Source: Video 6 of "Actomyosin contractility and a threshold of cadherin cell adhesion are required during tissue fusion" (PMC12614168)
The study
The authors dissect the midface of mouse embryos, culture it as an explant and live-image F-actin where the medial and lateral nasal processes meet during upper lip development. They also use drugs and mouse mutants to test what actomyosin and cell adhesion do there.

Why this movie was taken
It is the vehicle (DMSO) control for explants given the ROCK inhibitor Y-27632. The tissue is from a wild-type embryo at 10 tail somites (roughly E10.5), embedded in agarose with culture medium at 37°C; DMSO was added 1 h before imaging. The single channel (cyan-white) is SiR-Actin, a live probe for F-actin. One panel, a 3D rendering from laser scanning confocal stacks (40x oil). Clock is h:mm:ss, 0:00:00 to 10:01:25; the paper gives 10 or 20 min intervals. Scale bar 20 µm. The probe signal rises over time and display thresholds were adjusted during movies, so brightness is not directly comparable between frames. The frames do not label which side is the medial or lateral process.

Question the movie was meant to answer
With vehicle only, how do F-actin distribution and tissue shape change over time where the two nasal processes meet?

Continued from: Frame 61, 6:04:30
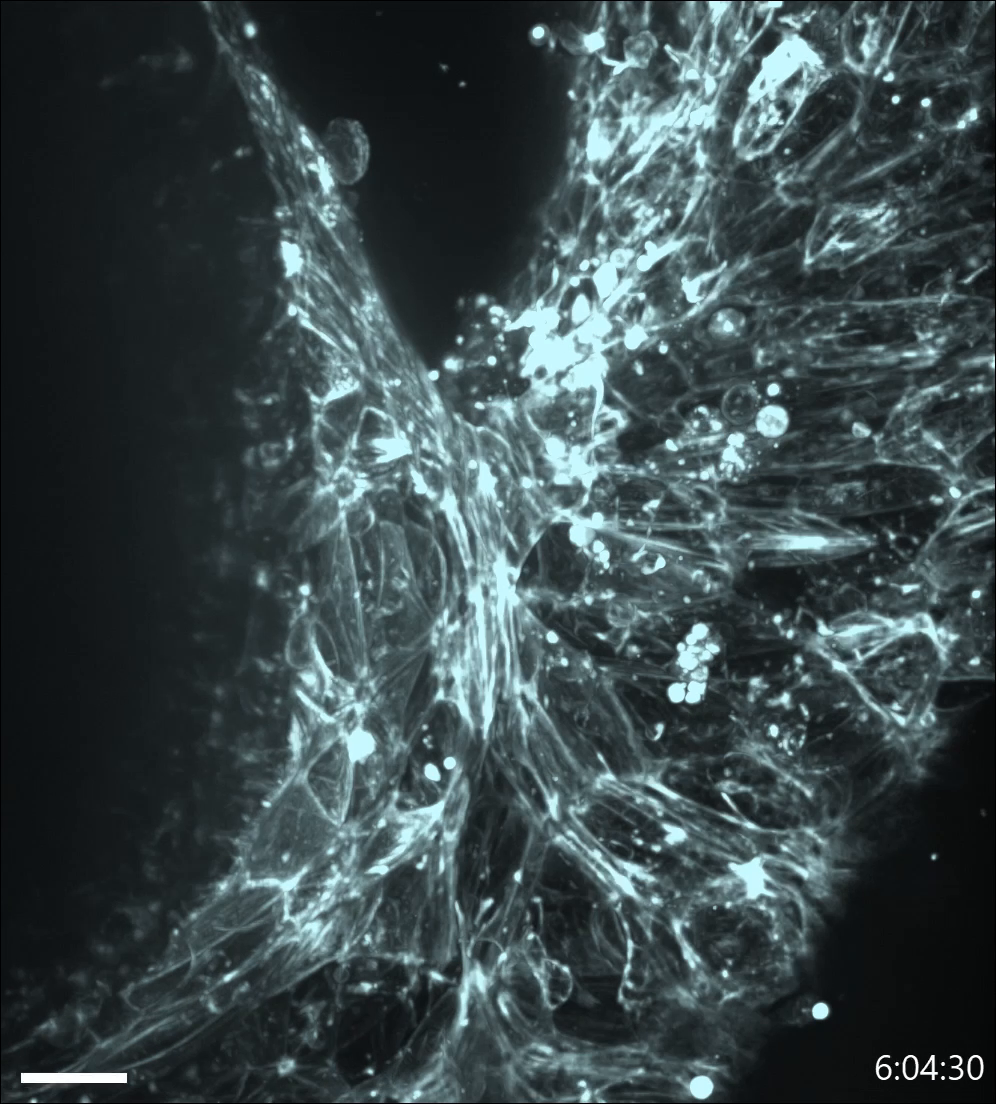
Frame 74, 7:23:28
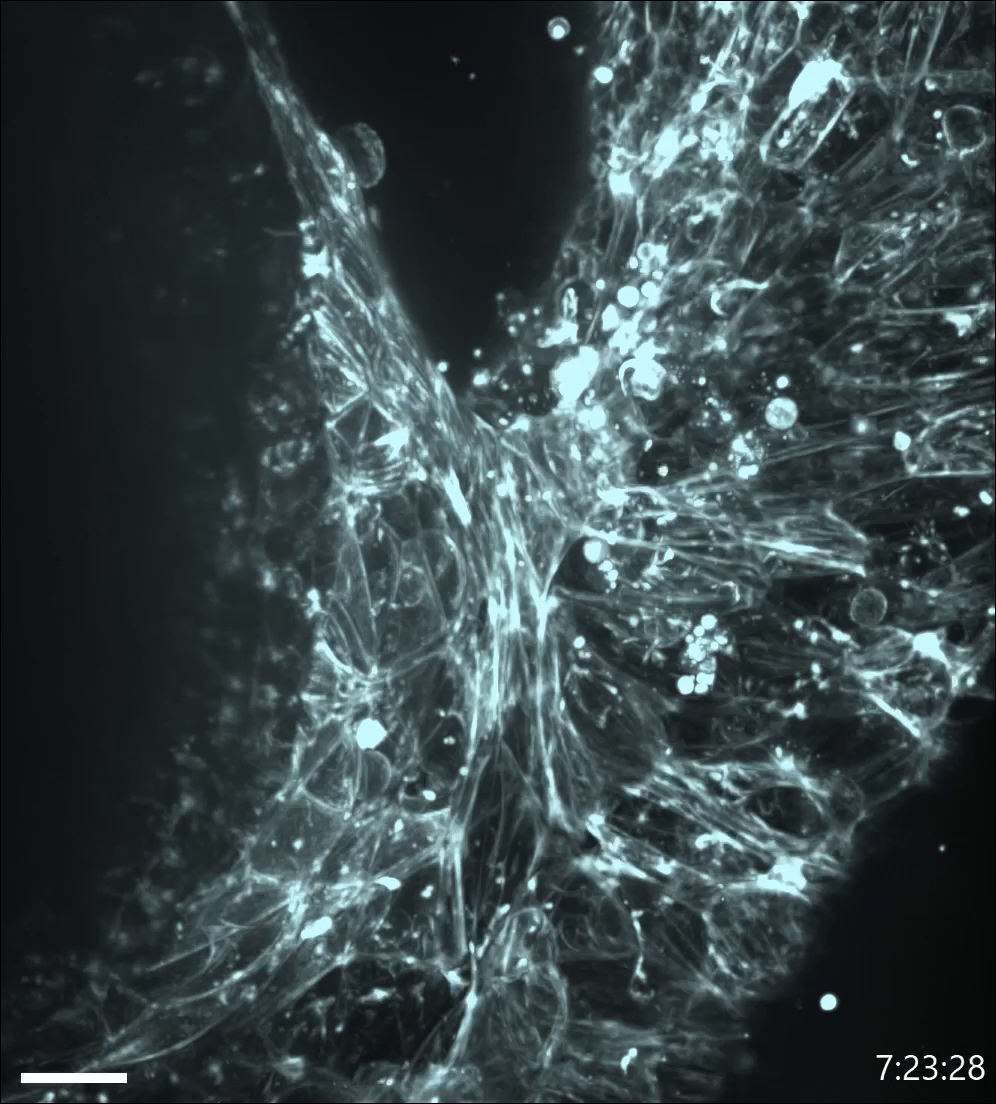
The seam epithelium keeps its long, parallel F-actin bundles but redistributes them, loosening the narrow pinch point into a broader fork. The lower bundles on the sheet side swing to a steeper course, and the band divides into two main tracks around narrow, weakly labelled cells; the arched strand inserts on the sheet-side track. Myosin II pull is probably now shared by several cable paths, though cell exchange or altered imaging depth could contribute.

The star-shaped convergence and sheet remnants no longer separate measurably, so flank spreading has paused. Between them, however, the seam itself starts to move toward the sheet: cells around the knot shift about 4–5 µm that way, against about 2 µm for the remnants and the opposite flank. The notch makes no advance beyond shared drift.

In the sheet, the narrowed spindle cell gives way late in the interval to a wider, blunt-ended fan of bundles, so its narrowing was not a steady path to shedding. A rounded, actin-rimmed body appears nearby and persists, possibly an extruding cell. Beside the notch, the dense cluster breaks up into separate bodies, exposing aligned cells beneath; dying-cell debris is probably dispersing.

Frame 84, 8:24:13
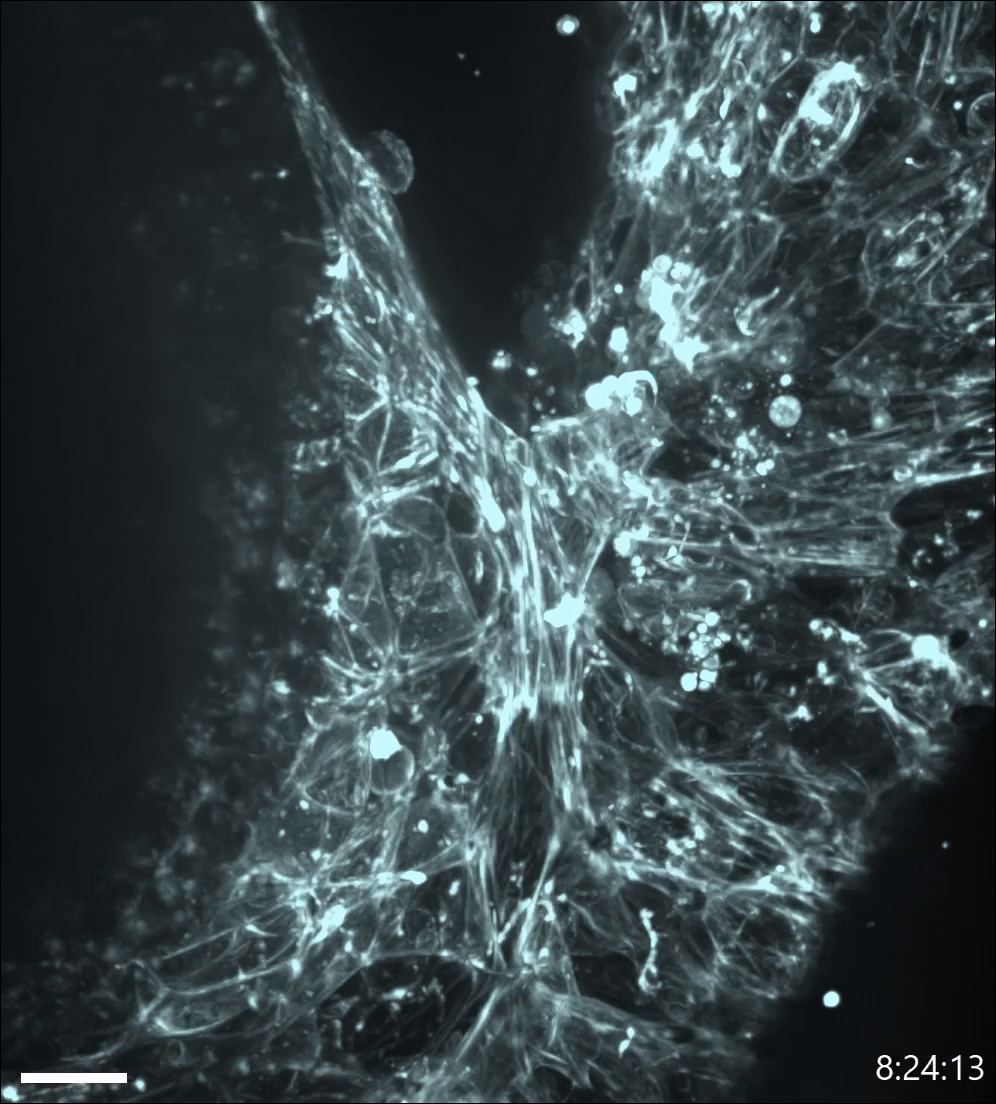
The opposite process now draws toward the sheet, so the earlier flank spreading has given way to modest convergence. Near the notch, its edge and the rounded body on it move about 5 µm toward the gap's far side while the sheet's remnants barely shift, and the gap narrows by about 2 µm. Myosin II contraction of the cables aligned along this edge could contribute, as could tissue growth or explant tilt. The notch still does not advance, so the processes approach without visibly extending the seam.

In the seam, the knot on the sheet-side track gains a compact, intense F-actin mass, possibly a reinforced adhesion or a contracting cell. Below it the two tracks persist around weakly labelled cells and meet again farther down.

At the seam's far end, the arched F-actin strand bordering a dark area smooths into one continuous line, as if taut, and another dark area opens behind the blunt fan of bundles, where surface cells may be retracting or being lost. The sheet's newer rounded body fades to a faint outline in the last image, from focus change or loss of its actin rim. Dying-cell debris moves off the notch, exposing its edge.

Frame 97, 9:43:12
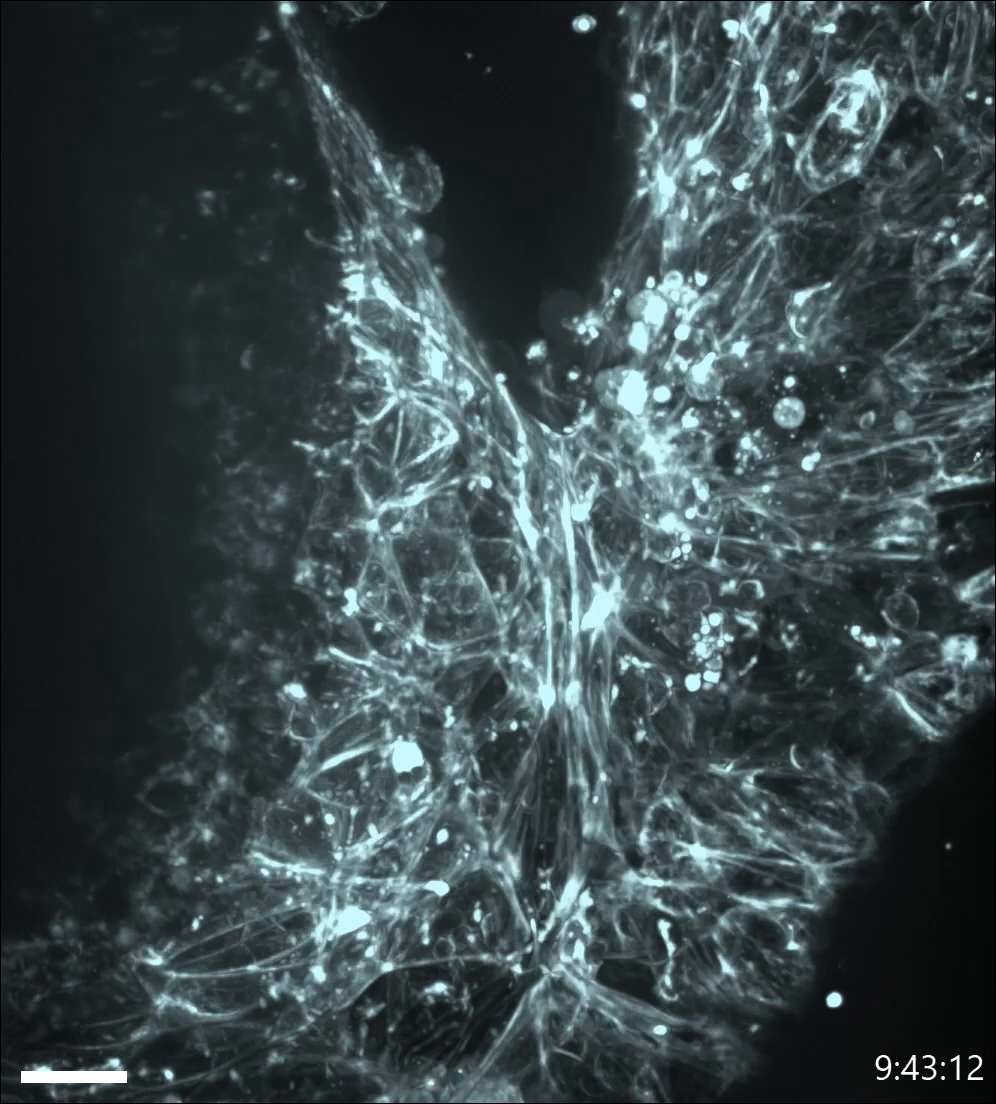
The joined epithelium is being drawn sideways toward the flat sheet, continuing the earlier convergence. The notch, knot and rounded body on the opposite edge each move about 6–7 µm that way. The sheet remnants move only about 1 µm and the opposite flank lags, so cells on the sheet side have less room while those on the other side are probably stretched. Myosin II pull from the sheet's bundles or along the seam is plausible, but growth or tilt could contribute. The notch still makes no advance into the gap.

Within the seam, many bundles resolve into two straight parallel cables ending in bright points at the pinch, probably anchoring junctions. The strand joining knot to sheet straightens, thins and is lost after about 9:07, suggesting that this link was remodelled or released, although the knot keeps shifting.

In the sheet, the blunt fan shrinks late in the interval. The rounded body that had faded at 8:24 regains its actin rim about 20 min later in the same place, now oval, so its fading was brief and it had not been shed. Near the notch, the capped dying-cell cluster breaks up and joins the other debris.

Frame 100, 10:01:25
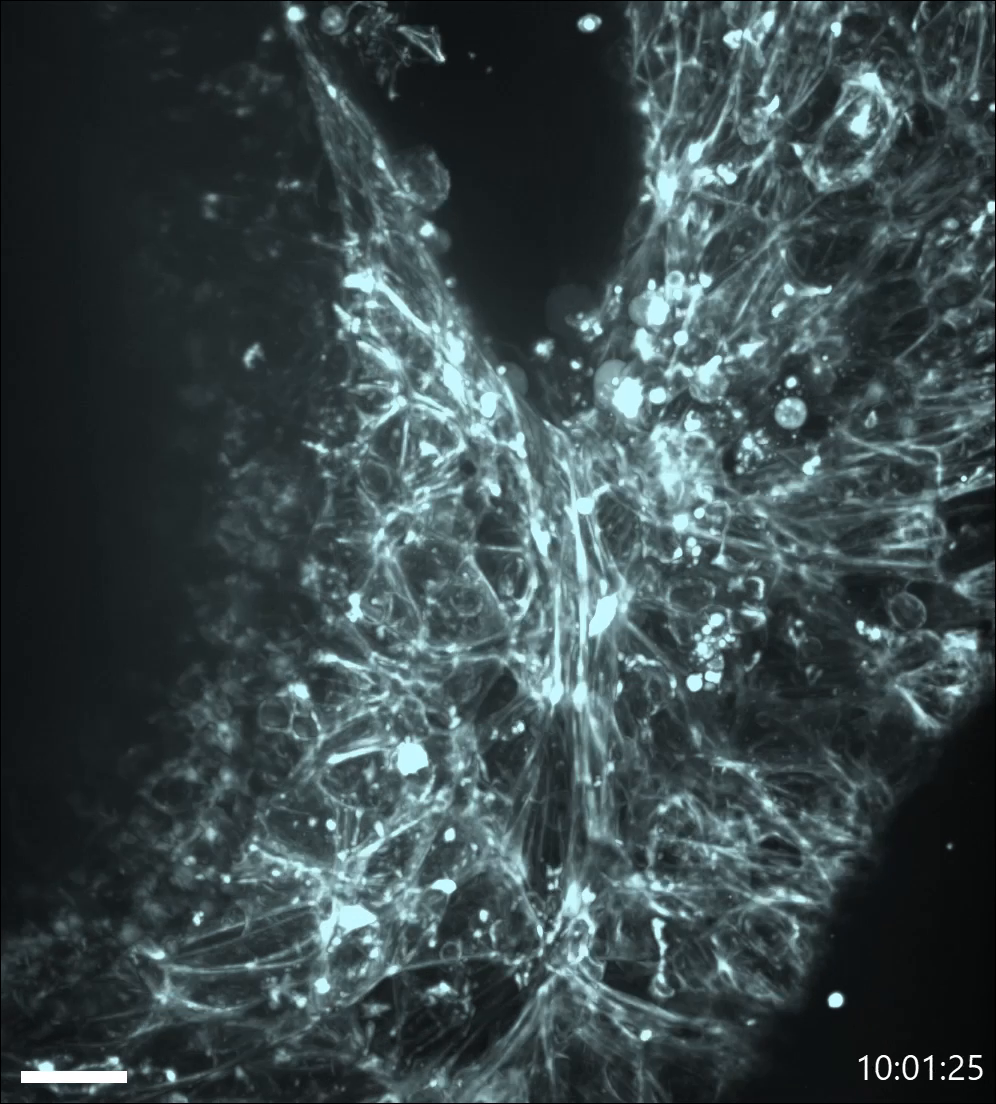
The seam epithelium ends the movie still under apparent tension, with its cables largely maintained. The pinch point and the rounded body on the opposite edge move another 1.5–2 µm toward the sheet, while remnants there stay put, so sideways convergence continues slowly. The notch makes no clear advance. Between knot and pinch, the two main cables stay about 4.5 µm apart among thinner strands, and both keep their bright end points, which suggests that the same anchors are still holding. F-actin bundles also thicken along the opposite edge leading into the notch, though display changes may contribute.

A new smooth, weakly labelled bleb bulges at the notch and one on the dying-cell cluster enlarges, fitting continued cell breakdown. The sheet's oval body persists without dividing.

Overall, this vehicle-treated tissue showed no clear lasting extension of its seam: the notch first moved toward the gap with its neighbouring cells, then lost ground, while aligned F-actin cables formed, frayed and re-formed and the flanks first spread and later converged. ROCK–myosin II involvement remains an inference from this control alone.

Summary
The nasal processes join through their surface epithelium, whose cells can transmit tension through F-actin bundles anchored at junctions. At 0:00 the processes already met at a notch, with thin actin strands along a seam-like groove and broad, flat, probably peridermal cells on the better-resolved process. Until about 2:00 the notch moved toward the gap together with its flanking cells, stretching the seam by a few micrometres without clear new joining. Aligned bundles formed a thick band along the seam by 3:02, while bundles in the flat sheet pointed toward it. Between about 3:00 and 4:45 the dense notch edge pulled back by roughly 10 µm, and the thin layer left bridging the corner faded by about 6:15. The flanks spread apart until about 6:00, perhaps flattening the groove, while the sheet's far corner dropped out of view, so tilt or curvature may contribute. The band frayed from about 4:00 to 5:20, rebuilt by 6:04–7:05, divided into two tracks by 7:23, and ended as parallel cables with bright end points. The seam shifted toward the sheet from about 6:30, and the opposite edge followed from about 7:00. Rounded, blebbed bodies persisted near the notch, probably extruded or dying cells. Myosin II probably powers the tension, but it was not imaged.

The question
This movie answers the question partly. With vehicle only, F-actin changes from thin outlines and sparse strands (0:00:00) to aligned bundles along the seam and into both flanks (3:02:15). These fray (4:45:31), then re-form and persist as cables (8:24:13, 10:01:25). The seam stretches at first, its notch then retreats, the flanks spread, and the seam and opposite edge later move toward the sheet; the gap never closes. Alignment and relative displacement are clear, but the amount of F-actin added is not, because probe signal and display changed. Depth, tilt and the poorly resolved process limit shape readings, and new images come only about every 20 min. In the paper's Y-27632 movie no comparable aligned seam band forms, although bundles still appear in its flat sheet, so ROCK may matter most at the seam. Each condition is one explant here, and the treated one starts with far more debris.

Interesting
1. The seam's alignment falls from about 3:00 to 5:20, recovers by about 7:05 and dips again near 8:24. This could mean that tension is maintained by turnover or cell exchange. I am moderately sure of the reorganisation, less of its cause, since imaging depth may vary. Mosaic membrane labelling with a myosin II reporter, plus laser cuts in both phases, would test it.

2. Two cables end in bright points at the pinch (9:43–10:01) that keep their spacing as the seam shifts sideways. They may be reinforced adherens junctions linking cells in series. The points are clear; their identity is a guess. E-cadherin and vinculin imaging, then ablation of one point, would test it.

3. Flat-cell outlines give way to stress-fibre-like bundles while one rounded sheet cell, present from the start, breaks into fragments by about 6:00. Periderm may be shed, exposing basal cells, or flat cells may simply build bundles; deeper probe penetration is another explanation. My confidence in shedding is low to moderate. Live periderm and basal reporters with a caspase sensor would separate these.

